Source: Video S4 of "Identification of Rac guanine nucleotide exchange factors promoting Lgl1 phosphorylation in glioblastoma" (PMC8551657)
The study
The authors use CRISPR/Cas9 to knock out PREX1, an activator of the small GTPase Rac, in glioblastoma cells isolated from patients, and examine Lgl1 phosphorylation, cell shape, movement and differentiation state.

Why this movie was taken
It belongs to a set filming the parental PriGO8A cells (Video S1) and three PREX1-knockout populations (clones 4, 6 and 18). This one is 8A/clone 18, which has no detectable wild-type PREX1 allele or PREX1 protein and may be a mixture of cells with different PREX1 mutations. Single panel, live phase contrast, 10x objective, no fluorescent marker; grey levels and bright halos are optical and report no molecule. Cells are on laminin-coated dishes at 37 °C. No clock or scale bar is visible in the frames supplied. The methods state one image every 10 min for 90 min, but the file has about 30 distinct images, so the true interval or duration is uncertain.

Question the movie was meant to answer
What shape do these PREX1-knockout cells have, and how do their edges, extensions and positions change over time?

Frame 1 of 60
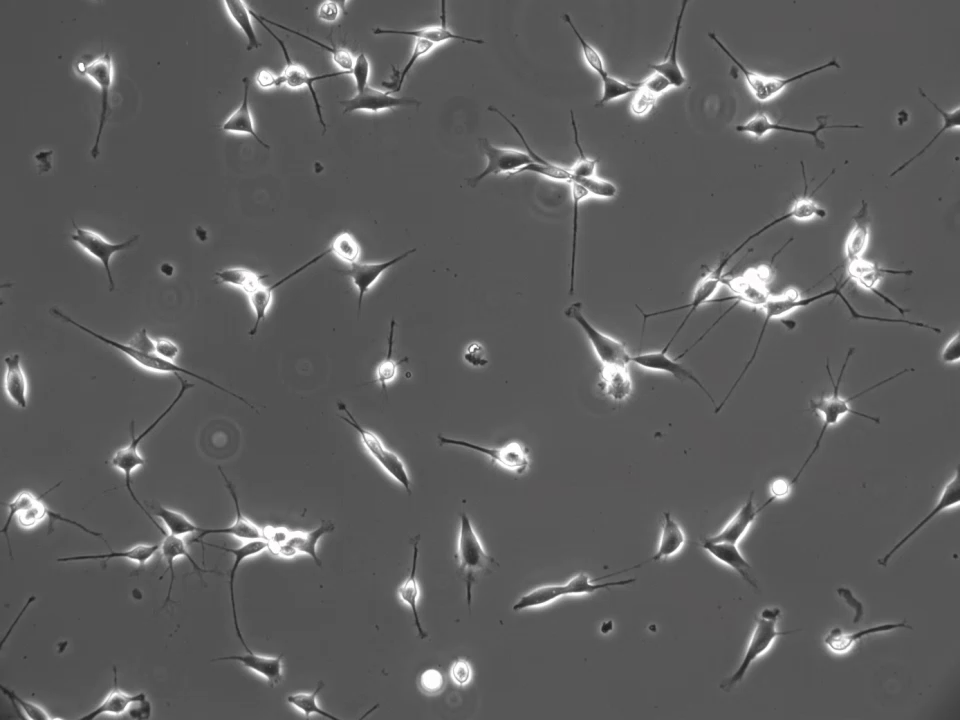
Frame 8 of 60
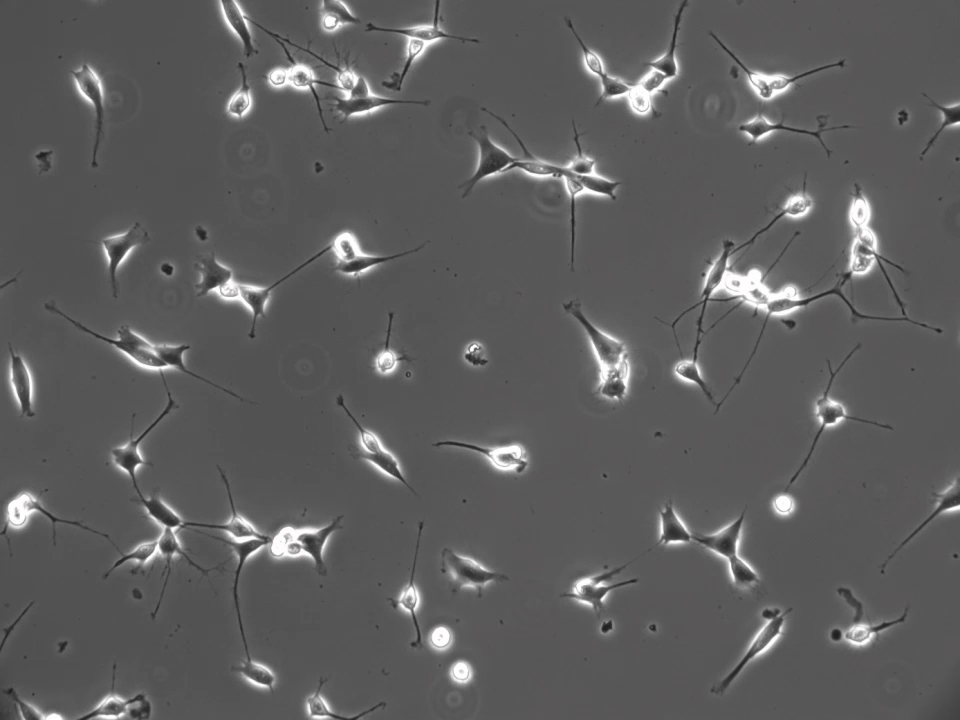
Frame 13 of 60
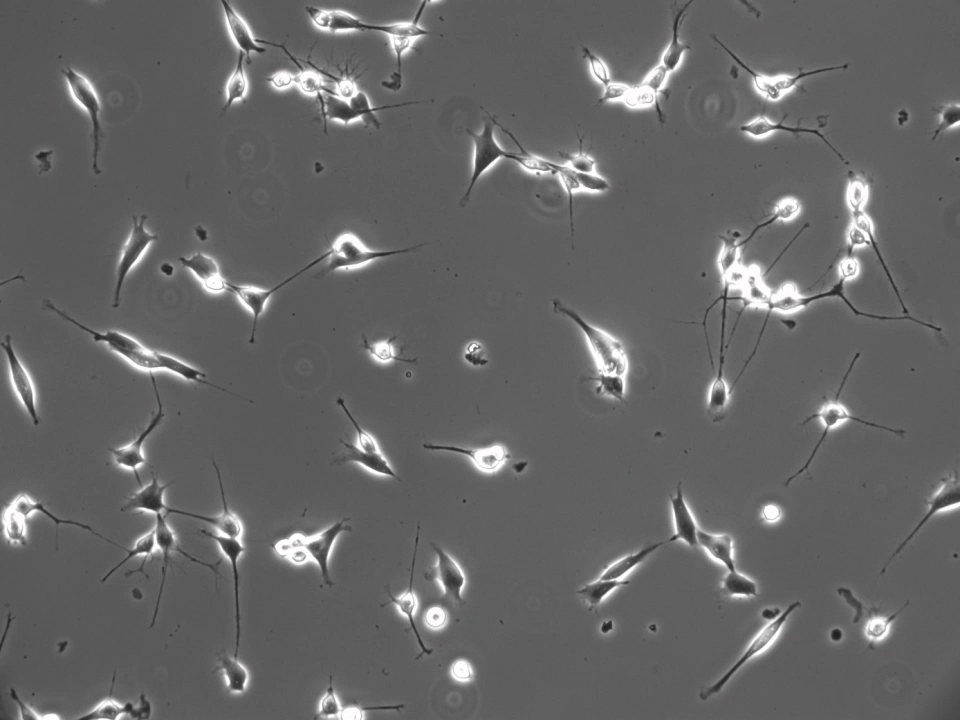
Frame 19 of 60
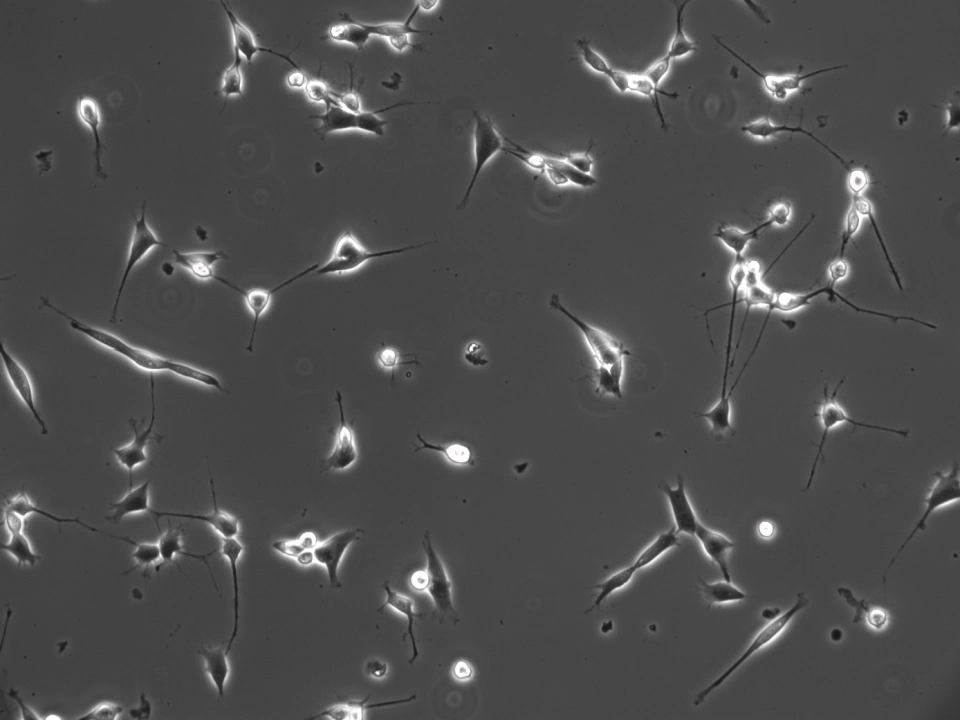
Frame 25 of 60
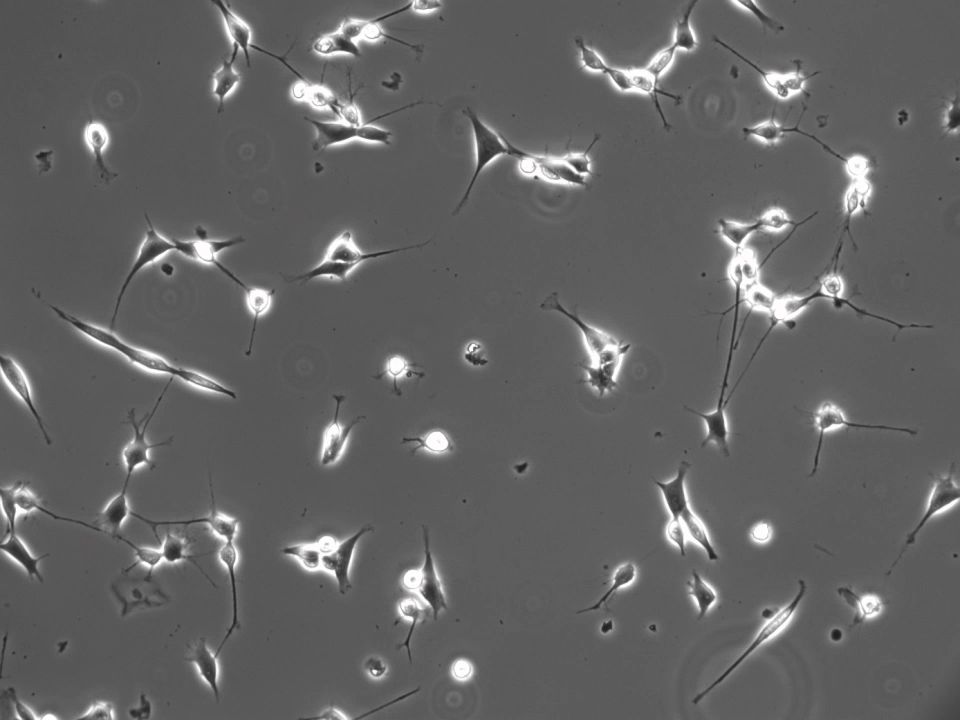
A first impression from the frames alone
Rounded cells without visible protrusions travel several diameters and dock on spread neighbours. Seen: in frame 1 two round cells lie side by side. One climbs about four of its own diameters by frame 19 and comes to rest on a spread neighbour, while its twin stays put to the end. A second round cell stays near one place until about frame 31, then moves in successive images toward a nearly stationary lower-right cell; by frame 55 it is no longer resolved as a separate body. The stationary twin and the different directions of the two journeys argue against stage drift or uniform flow. Inference: unresolved thin tethers reeling the cells in, amoeboid or bleb-driven movement with low Rac, or local convection of unattached cells. At the end, attachment, engulfment and entosis are all possible.

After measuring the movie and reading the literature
Loose round tumour cells drift, then join neighbours
Two of three bare round cells in this film move several cell widths and end beside neighbours, but one was absent from a near-simultaneous published picture and probably floated in, and the other zig-zagged before approaching, so this looks like loosely held round cells settling and re-attaching rather than homing.

In this PREX1-knockout film, 2 of 3 bare round cells travel and end beside neighbours; the third stays within about 2 px. The tests that would settle why are absent: no beads, no nuclear marker, only ten images at nominal 10 min spacing, and too few cells to test attraction.

The journeys are real. Small specks show a median shift of at most 0.2 px in every interval, and the same code recovers an imposed 3 px shift. The first cell moves 99 px by frame 19 while its spread neighbour also moves to meet it. At frame 31 two bright bodies stand where one disc was, later replaced by flat cells; division is likely but inferred.

The second cell was not waiting in place. Of nine steps, two pointed away from the target and two only partly toward it before the last four became strongly directed. The target itself crawled 116 px. At frame 55 two bodies remain, so engulfment is unsupported. The cell was not always bare: fine processes reach it in frames 1 and 7, with stubs at 31 and a tuft at 43. No line spans the gap during the approach.

The source figure changes the picture. Figure 4A shows this field with the other cells in nearly the same places as frame 1, including the second cell and the twin, but without the first cell. The simplest inference is that it was afloat or newly settled; the order of the two images and any editing are unknown. That favours passive settling and sticking for the first cell. For the second, passive shifting and short-lived processes remain about equally open.

Other films are mixed. One clone 6 cell retracts its process, moves bare for three images, rejoins its cluster and regrows a process; another leaves its cluster and stays alone. One parental disc makes contact after about 10 px. None of 7 tracked parental discs moved more than 18 px net, but that is one field, so I do not attribute the difference to PREX1. My earlier step counts mixed in process-bearing cells and are not used.

The retrieved passages and opened figures of the source do not report this. The nearest opened paper describes round, blebbing, motile glioma cells after SOX2 loss; rounded movement linked to lower Rac is proposed elsewhere. What is left as new is a two-cell anecdote. Beads, a nuclear label and one-minute imaging in parental and knockout cells would decide it.

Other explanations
1) A transient round phase of attached cells (retraction or mitosis) moved by short-lived processes between images, ~35%. For: clone 6 cell with process at frame 7, bare at 13-25, process again at 31; an elongated cell rounds to a disc here by frame 55; a parental cell does so too but then stays put; stubs on cell 2. Against: absence of cell 1 in Fig 4A. 2) Thin tethers reeling cells in, ~10%. For: processes reach cell 2 in frames 1 and 7; last steps straight. Against: no line across the gap after contrast stretch; early steps sideways or away. 3) Low-Rac amoeboid/bleb movement, ~7%: published for rounded glioma cells; no bleb resolved and no Rac measured here. 4) Identity swap between images, ~3%: each disc is the only bare one in reach, but gaps are 10 min. 5) Engulfment: unsupported, two bodies remain. 6) Stage drift: excluded.

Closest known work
Nearest opened: PMC3228695 (passages): SOX2-depleted glioma cells become fully round, bleb and migrate. Same: round moving glioma cells in time-lapse. Differs: other gene, resolved blebs, no docking reported in the passages. PMC8773151 (opened, a check, passages): drug-treated glioma cells adopt a rounded mode that the authors link to reduced Rac activation; no docking there. PMC10165398 (abstract only): rounding after partial adhesion loss, and re-spreading. PMC3763371 (abstract only): mitotic rounding. Left as new: only the anecdote that 2 of 3 bare PREX1-null discs end beside neighbours.

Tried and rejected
Step counts per movie (15 of 27 in S4, 9 of 27 in clone 6, 0 of 53 parental above 10 px) are withdrawn as evidence: they mix process-bearing cells and false links, and the per-body recount still contains such tracks in S4 and clone 6, which I removed by eye. The stricter detector also misses cell 1. My first reading that a dark disc near (838,635) newly settled by frame 7 was wrong: it is already there in frame 1, against the other cell. Single-speck templates failed and were replaced by a check. Stage drift, repeated frames and engulfment rejected. Physical speed not given: by my estimate the Fig 4 bar implies about twice the pixel size I expect for this objective and camera.

